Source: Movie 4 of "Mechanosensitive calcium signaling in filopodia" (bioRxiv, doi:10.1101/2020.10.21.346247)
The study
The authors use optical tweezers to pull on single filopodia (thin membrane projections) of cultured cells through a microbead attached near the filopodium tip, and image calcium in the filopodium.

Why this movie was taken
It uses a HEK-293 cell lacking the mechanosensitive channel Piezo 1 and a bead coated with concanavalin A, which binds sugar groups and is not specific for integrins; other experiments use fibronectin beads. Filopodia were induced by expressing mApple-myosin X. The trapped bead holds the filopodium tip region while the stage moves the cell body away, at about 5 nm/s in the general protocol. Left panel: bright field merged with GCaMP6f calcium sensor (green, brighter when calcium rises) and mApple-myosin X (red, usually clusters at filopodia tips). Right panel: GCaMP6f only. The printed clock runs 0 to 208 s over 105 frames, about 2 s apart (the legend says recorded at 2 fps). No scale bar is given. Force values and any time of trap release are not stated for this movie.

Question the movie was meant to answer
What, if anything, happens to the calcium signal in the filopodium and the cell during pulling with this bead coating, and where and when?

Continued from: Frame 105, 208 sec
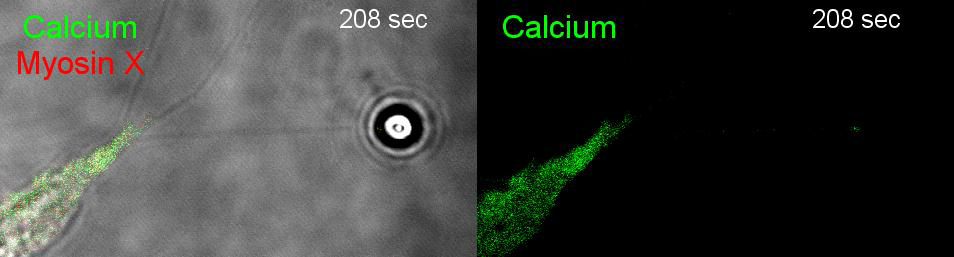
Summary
The loaded filopodium is a thin membrane tube, held at its tip by a concanavalin A bead while the stage draws the cell away. Calcium entering such a small volume can rise locally and be cleared quickly by pumps and diffusion. Its outer part may be a bare membrane tether: in HeLa cells, pulled concanavalin A beads mostly drew tethers and never made the actin core grow (PMC6689027).

For about 90 s the filopodium showed only faint GCaMP6f grains, with a weak speck recurring at the bead from about 20 s. Calcium then rose in two bursts. The first had events at 92–96, 104, 110–112 and 118–122 s. After about 30 s of quiet came 154 (weak), 158, 168–170, 174–182, 188–194 and 198–200 s (weak). Most were brightest at the bead, tapered toward the cell and cleared within about 2–10 s, and the filopodium was quiet at 208 s with the bead still held.

The event at 118–122 s differed. Its profile changed from tip-high to level to brightest near the cell, apart from the tip spot, and at 122 s GCaMP6f in the process rose by about 40%, most at the end nearest the filopodium. This faded over about 4 s and is probably a brief cell calcium rise. No other event was matched in the process. Its flank ruffled throughout, and brighter patches there followed thickness. Myosin X formed no lasting cluster at the bead.

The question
In this filopodium, without Piezo 1 and with a concanavalin A bead, repeated brief calcium transients begin at 92 s. They usually start and stay strongest beside the bead. The cell stays quiet except for one probable, modest rise at 122 s as the signal reaches the filopodium's cell end. The clearest frames are 92–96, 112, 118–122, 158, 174 and 188 s; 98, 124 and 208 s show recovery.

The movie answers what, where and when clearly for the filopodium and less surely for the cell. It answers only partly whether pulling is the cause, because force is not given and there is no unpulled period or comparable control filopodium. In the study's trap-off movie of another cell, the bead-bound filopodium shows no such transient, but a free neighbour flares, so spontaneous events do occur. Neither Piezo 1 nor an integrin-specific coating is needed, but concanavalin A may still bind integrins.

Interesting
First, calcium usually appears highest at the bead, clears there last and at 118–122 s moves inward, suggesting entry channels near the contact. The study's movie in calcium-free medium shows no rise in the pulled shaft, which fits entry from outside. L-type channels, which sit with myosin X at filopodium tips in cancer cells (PMC5146291), are candidates. I am confident of the pattern, less of the channel. Faster line imaging with a ratiometric sensor and channel blockers would test it.

Second, the pulse that reached the cell end coincided with a graded rise in the process and the free filopodium. A filopodial signal may sometimes trigger a wider response; another movie of the study shows a stronger example. Confidence is moderate, because one event cannot show cause and a detection effect is possible. Faster imaging of many filopodia, with stores emptied or entry blocked, would test it.

Third, transients come in bursts, while the bead creeps toward the cell by about one-sixth of its diameter, mostly after 60 s, and keeps creeping through the quiet gap. Load is therefore probably rising throughout, so a simple tension threshold does not explain the timing; drift of the bead is possible. Bead force aligned with event times, plus hold, release and no-pull trials, would test it.

